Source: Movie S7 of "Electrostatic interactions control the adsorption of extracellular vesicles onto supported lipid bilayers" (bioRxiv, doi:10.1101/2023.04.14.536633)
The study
The authors bring extracellular vesicles (EVs) purified from bovine milk into contact with synthetic supported lipid bilayers, flat membranes lying on a solid support. They vary the bilayer's surface charge by mixing zwitterionic DOPC with cationic DOTAP, and test how charge affects the EV-bilayer interaction. No cells are present.

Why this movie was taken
It shows EVs with the pure DOPC bilayer, the composition without any cationic lipid, in a borosilicate well. It is a single-panel confocal (CLSM) view with two channels overlaid. Green is the bilayer, labelled with a β-Bodipy lipid dye; red is EVs, labelled with a Cy5 lipid dye. The average EV radius is about 76-95 nm, below the resolution limit (about 250 nm), so the size of a red spot is not the true size of an EV. The movie has 60 frames; no clock is printed, and the frame interval and time after EV addition are not stated. Scale bar 50 µm; the field is about 150 µm wide.

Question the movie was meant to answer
How do EVs that come near the pure DOPC bilayer behave over time?

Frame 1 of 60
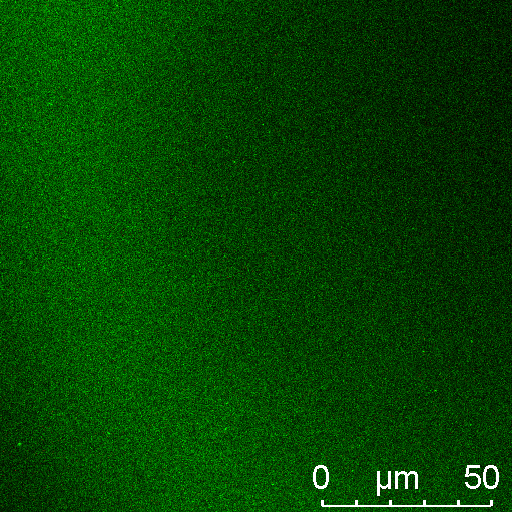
The system is a synthetic membrane facing natural vesicles: a DOPC bilayer about 4-5 nm thick, resting on borosilicate glass over a thin water film, with milk EVs in the buffer above. DOPC bilayers are fluid at room temperature, so their lipids normally diffuse sideways. DOPC headgroups are zwitterionic and nearly neutral overall, while EVs generally carry net negative charge from anionic lipids and glycoproteins. Without DOTAP, the bilayer offers no strong electrostatic attraction, and hydration repulsion should oppose close contact. The experiment asks whether EVs that reach this surface bind, move along it, fuse or diffuse away. A free EV of this size should diffuse at roughly 2-3 µm²/s, so one that does not bind could cross the thin optical section in about a second or less.

At this point the bilayer appears continuous, its Bodipy signal filling the field without sharp-edged holes. The broad dimming toward one side probably reflects a tilted focal plane rather than missing membrane. The few bright Bodipy points are probably unfused liposomes or lipid clumps left from bilayer formation. No distinct Cy5 spot stands out from the noise, so no EV is detectably docked, and Cy5 lipid has not visibly spread into the bilayer. Whether EVs have yet reached the surface cannot be told from this frame.

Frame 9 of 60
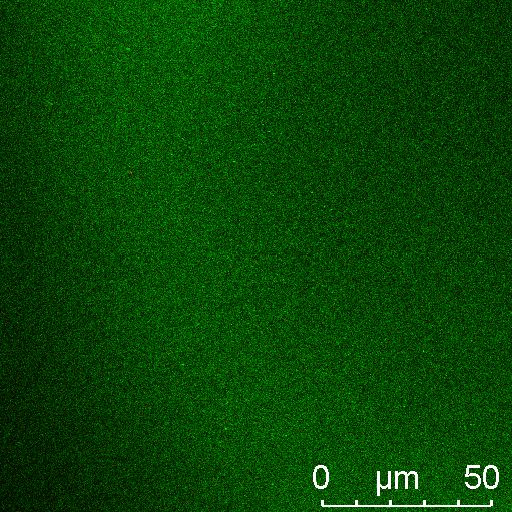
The EVs still form no layer on the DOPC bilayer, but one compact Cy5 spot now stands out. It is already faint at frame 2 and keeps the same place through frame 9, so it is probably a single EV or small cluster held at the surface rather than one passing through. Its signal rises gradually, more like an object coming into focus than one landing. No Cy5 halo surrounds it, so nothing suggests its lipid has merged into the bilayer.

The diffuse Cy5 background across the field also about doubles by frame 9, while mean Bodipy brightness is almost unchanged. This could be unresolved fast EVs, free dye, a little dye in the membrane, or the Cy5 channel coming into better focus; the movie cannot separate these.

The bilayer itself looks intact. Its brightest zone moves steadily across the field while several Bodipy points keep their positions, which fits a tilted focal plane drifting in height rather than membrane flowing. Those points are therefore probably liposomes or lipid clumps stuck to the support, and the one that fades at the dimming edge has probably just left focus.

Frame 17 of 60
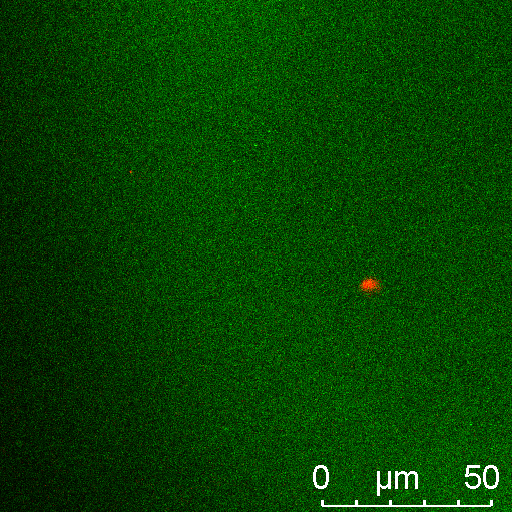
An EV aggregate has probably come close to the DOPC bilayer from the buffer above. A faint, diffuse Cy5 haze appears at frame 12, becomes a ring-like disc at frame 13 as an out-of-focus body would, and is a compact bright patch from frame 15. It travels about 16 µm over these five frames in steps of roughly 3-6 µm, mostly one way, so a current may help carry it. At about 4.6 by 3.3 µm, the patch is far too large and bright for one EV and is probably a cluster. It still moves roughly 3 µm between the last two frames, so it is not firmly anchored. Fusion should instead make concentrated Cy5 spread outward and fade, and no such spreading is visible.

The small Cy5 spot stays at the same place, probably an EV or small cluster held at the surface, perhaps at a bilayer defect. It is not alone: at least three fainter Cy5 specks also return at fixed places, with no Bodipy counterpart. Sparse attachment can therefore probably occur without DOTAP, though the specks may have been present earlier and only come into focus. The surrounding bilayer remains visibly continuous, and no EV layer forms.

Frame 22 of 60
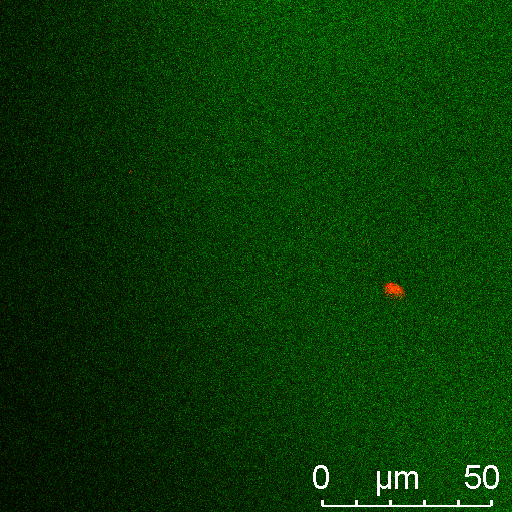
The EV cluster is probably still suspended just above the DOPC bilayer, moving up and down rather than binding. Its Cy5 signal blurs and fades over three frames until almost nothing remains, then returns compact and bright, displaced about 4 µm by the next frame. Bilayer brightness does not dip and recover with it, so the cluster itself probably left and re-entered the optical section. Its changing outline suggests tumbling, though defocus contributes. Net displacement is about 7 µm, mostly in one direction, so weak buffer flow may add to Brownian motion.

This recovery argues against fusion, because Cy5 lipid spread through a fluid bilayer would not regather, and no Cy5 trail or patch is left behind. By contrast, the small Cy5 spot flickers but keeps its position, as do the few fainter specks, still consistent with sparse attachment. No EV layer forms, as expected for a surface with little electrostatic attraction.

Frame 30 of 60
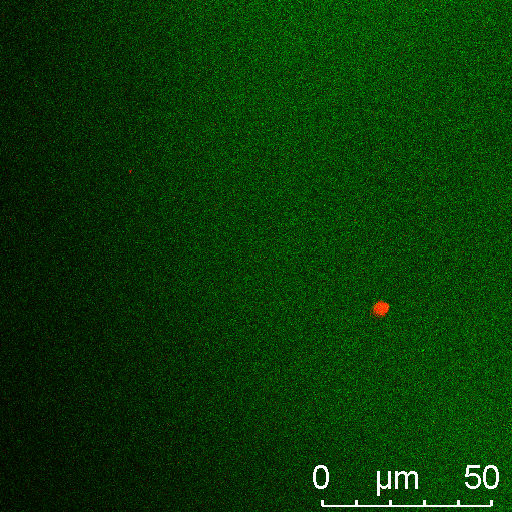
The EV cluster is still wandering above the DOPC bilayer without lasting binding. Its steps are uneven: it hardly moves at frames 24-26 (about 1 µm or less per frame), jumps about 5 µm by frame 27, and repeatedly reverses, ending about 7 µm from where it began. The near-stop could be a brief loose contact or just chance. This back-and-forth path fits Brownian motion better than steady drift, weakening my earlier suggestion of buffer flow. However, a particle about 4 µm across should diffuse at only around 0.1 µm²/s, so small currents probably help unless frames are many seconds apart.

The Cy5 outline turns from oblique to upright to nearly round, and it softens at frames 27-28 before sharpening again, as expected for an irregular aggregate that tumbles and bobs through focus. Its weight may keep it near the membrane even without adhesion. It leaves no Cy5 trail, and the Bodipy signal shows no hole where it passed, so nothing indicates fusion or bilayer damage.

The small Cy5 spot flickers but reappears at the same place, and the fainter fixed specks persist, still consistent with sparse attachment. No EV layer forms.

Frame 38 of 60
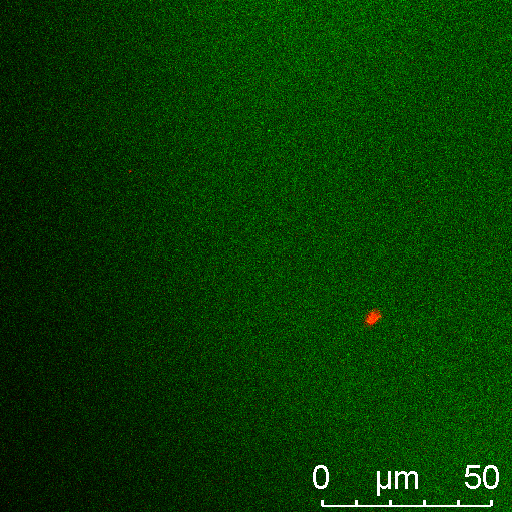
The EV cluster remains mobile near the DOPC bilayer and again fails to stick. It almost vanishes at frame 35, leaving only a broad trace of Cy5, then is compact again by frame 37. A fixed Bodipy point nearby stays visible throughout, so the cluster probably rose out of the optical section, though a slight focus shift may contribute. This second recovery further argues against fusion.

Its sideways steps are about 1-3 µm, for a net shift of only 3-4 µm. Its long axis reverses its slant between the last two frames, as a free or very loosely tethered body would. For a dense cluster this size, thermal energy alone should give only submicrometre lift, so such bobbing suggests gentle currents or near-neutral buoyancy; my idea that weight holds it down now looks weaker.

The small Cy5 spot is still in the same place. About five fainter specks also keep fixed places, so the surface holds a sparse set of attached EVs or dye particles; whether the faintest arrived late or only came into focus cannot be told. No EV layer forms, and the bilayer remains continuous.

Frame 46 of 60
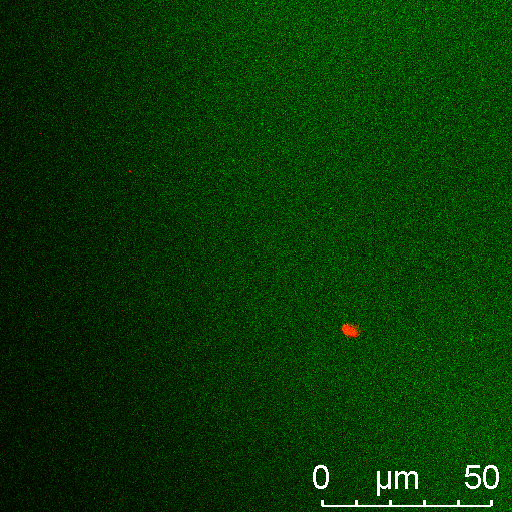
The EV cluster still moves over the DOPC bilayer without settling. It blurs at frames 39-40, partly sharpens, blurs again at frame 42, then becomes compact by frames 45-46, with its long axis slanting the opposite way. Its steps are about 0.5-3 µm, for a net shift of 7-8 µm. Bodipy signal beside it stays roughly steady, so vertical motion or tumbling probably explains most of the blurring, though small focus shifts may contribute. It neither breaks up nor sheds detectable Cy5 into the membrane, so its parts cohere better than they stick to DOPC. Residual milk protein could bind the EVs together. A clump of Cy5 dye or co-purified milk lipid cannot be excluded, since casein, fat globules and dye aggregates are known contaminants of milk EV work [PMC12941378].

The small Cy5 spot flickers but returns within a fraction of a micrometre. Vesicles held only by tethers in a fluid bilayer drift sideways, at about 1.4 µm²/s on a single tether [PMC8517973], so this one is probably pinned at a defect or to the glass, and so are the fainter fixed specks. They therefore say little about EV affinity for intact DOPC.

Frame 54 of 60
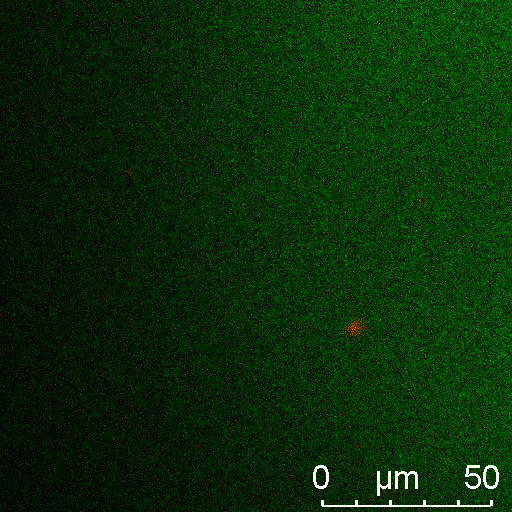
The EV cluster keeps jostling over the DOPC bilayer without anchoring. It takes steps of roughly 1-3.5 µm that largely cancel, leaving it only 1.5-2 µm from where it began. The steps have not shrunk, so adhesion is not visibly building up.

Its Cy5 signal weakens at frame 48 and again at 50, recovers partly at 51, then is dim and blurred at 52-54. The Bodipy signal around it also declines, but smoothly and by less than a fifth, and the brightest fixed Cy5 spot dims by about a third in place. The bilayer darkens most on its already dim side, so the tilted focal plane has probably drifted further, with bleaching possibly contributing. The cluster's swings are larger and go both ways, so its own bobbing or tumbling probably accounts for most of them, with focus drift adding to the last fade.

Fusion remains unlikely: the blurred patch still shifts as a unit by about 2.5 µm between 53 and 54, leaving no Cy5 behind, whereas lipid entering the bilayer would spread from a fixed point. No EV layer forms.

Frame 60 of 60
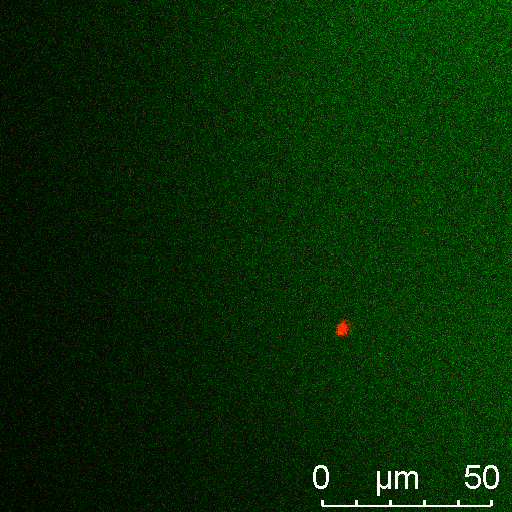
The EV cluster returns near the DOPC bilayer once more and may briefly linger, but it shows no firm binding. Its Cy5 signal partly recovers at frame 55, blurs to a dim disc at 56, then stays compact and bright from 57 to 60. Bodipy brightness does not follow these swings, so the cluster itself probably moved vertically or tumbled.

Sideways steps shrink from about 2-4 µm to 0.3-0.6 µm over frames 57-59, then one of about 1 µm follows. A similar near-stop at frames 24-26 ended in a jump, so this pause need not mean capture. The cluster's long axis keeps turning, so a loose contact or slower local flow could explain it, but so could chance over so few frames.

The concentrated Cy5 leaves no spreading patch, arguing against detectable fusion. The small Cy5 spot and several fainter fixed specks remain in place, and no EV layer has formed. Overall, this movie fits weak EV attraction to DOPC, although one mobile aggregate cannot represent single EVs, which may move too fast to detect.

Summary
Milk EVs are net negative (about -10 mV in one bovine milk preparation) and face a fluid DOPC bilayer that is nearly neutral (DOPC liposomes about +2 mV) [PMC13067232], so little electrostatic attraction is expected. Thermal motion and currents can bring vesicles close, but lasting capture needs adhesion. At frame 1 no EV is clearly detectable at the membrane. From frame 2 a small Cy5 spot brightens and keeps its place to frame 60. At least five fainter specks, most visible only when frames are averaged, also stay fixed, three of them by frames 10-17; all are probably pinned at defects or to the glass. A Cy5 body about 4-6 by 3-4 µm, probably an EV cluster, enters the optical section over frames 12-15. It then wanders, turns, and repeatedly fades and recovers (around frames 18-21, 35-37, 39-46 and 50-57), ending roughly 15 µm from its frame-17 position. It nearly stops at frames 24-26 and 57-59 but moves again each time. The bilayer stays visibly continuous and no spreading Cy5 patch forms. A faint diffuse Cy5 background about doubles by frame 9 and then levels off, which could be unresolved EVs, free dye, dye in the membrane or a focus change. The bilayer's shifting brightness probably reflects a tilted, drifting focal plane, perhaps with bleaching. Without a frame interval, these changes cannot be given as rates.

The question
Near pure DOPC, the large EV body stays mobile and shows no firm binding or detectable fusion. Its Cy5 signal regathers after fading, most clearly at frames 20-21, 35-37 and 56-57. No EV layer forms by frame 60. The few immobile spots are exceptions, so attachment is sparse rather than absent. The movie answers the question only partly: one aggregate may not behave like single EVs, which could cross the section unseen, and contact with the membrane is never resolved. Slow, uniform transfer of a little Cy5 lipid cannot be excluded. The role of charge needs the DOTAP comparison.

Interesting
1. The cluster stays together through repeated approaches, so its EVs may cohere more strongly than they adhere to DOPC, perhaps through residual milk protein. Milk fat globules average 3-4 µm [PMC9778015] and could also take up a lipid dye, but this body is elongated and tumbles, which fits an aggregate better than one round globule. Confidence is moderate that it is an aggregate, low about the cause. Test with size-exclusion cleanup, protease treatment, a neutral-fat stain, a dye-only control and electron microscopy.

2. The fixed spots stay put although lipids in a DOPC bilayer are normally fluid and singly tethered vesicles diffuse along such membranes at about 1.4 µm²/s [PMC8517973]. They may mark nanoscale defects exposing glass, rather than EV binding to intact membrane. They have no Bodipy counterpart, so they are not simply leftover bilayer lipid. Confidence is high that they are immobile, moderate about pinning. Test by FRAP around such spots, atomic force microscopy, and blocking defects with albumin before adding EVs.

3. From frame 17 the cluster's mean squared displacement grows nearly in proportion to elapsed frames, about 4 µm² per frame over short lags, with no persistence of direction. This looks like free diffusion rather than a fixed tether. A 4 µm body would need about 10 s or more per frame to move that far thermally; if frames are closer together, fluctuating currents must help. Its repeated returns to the focal plane may reflect weight or weak attraction. Confidence is moderate for the random walk, low for the cause. Test with timed three-dimensional tracking, inert beads of similar size and density, and varied salt.

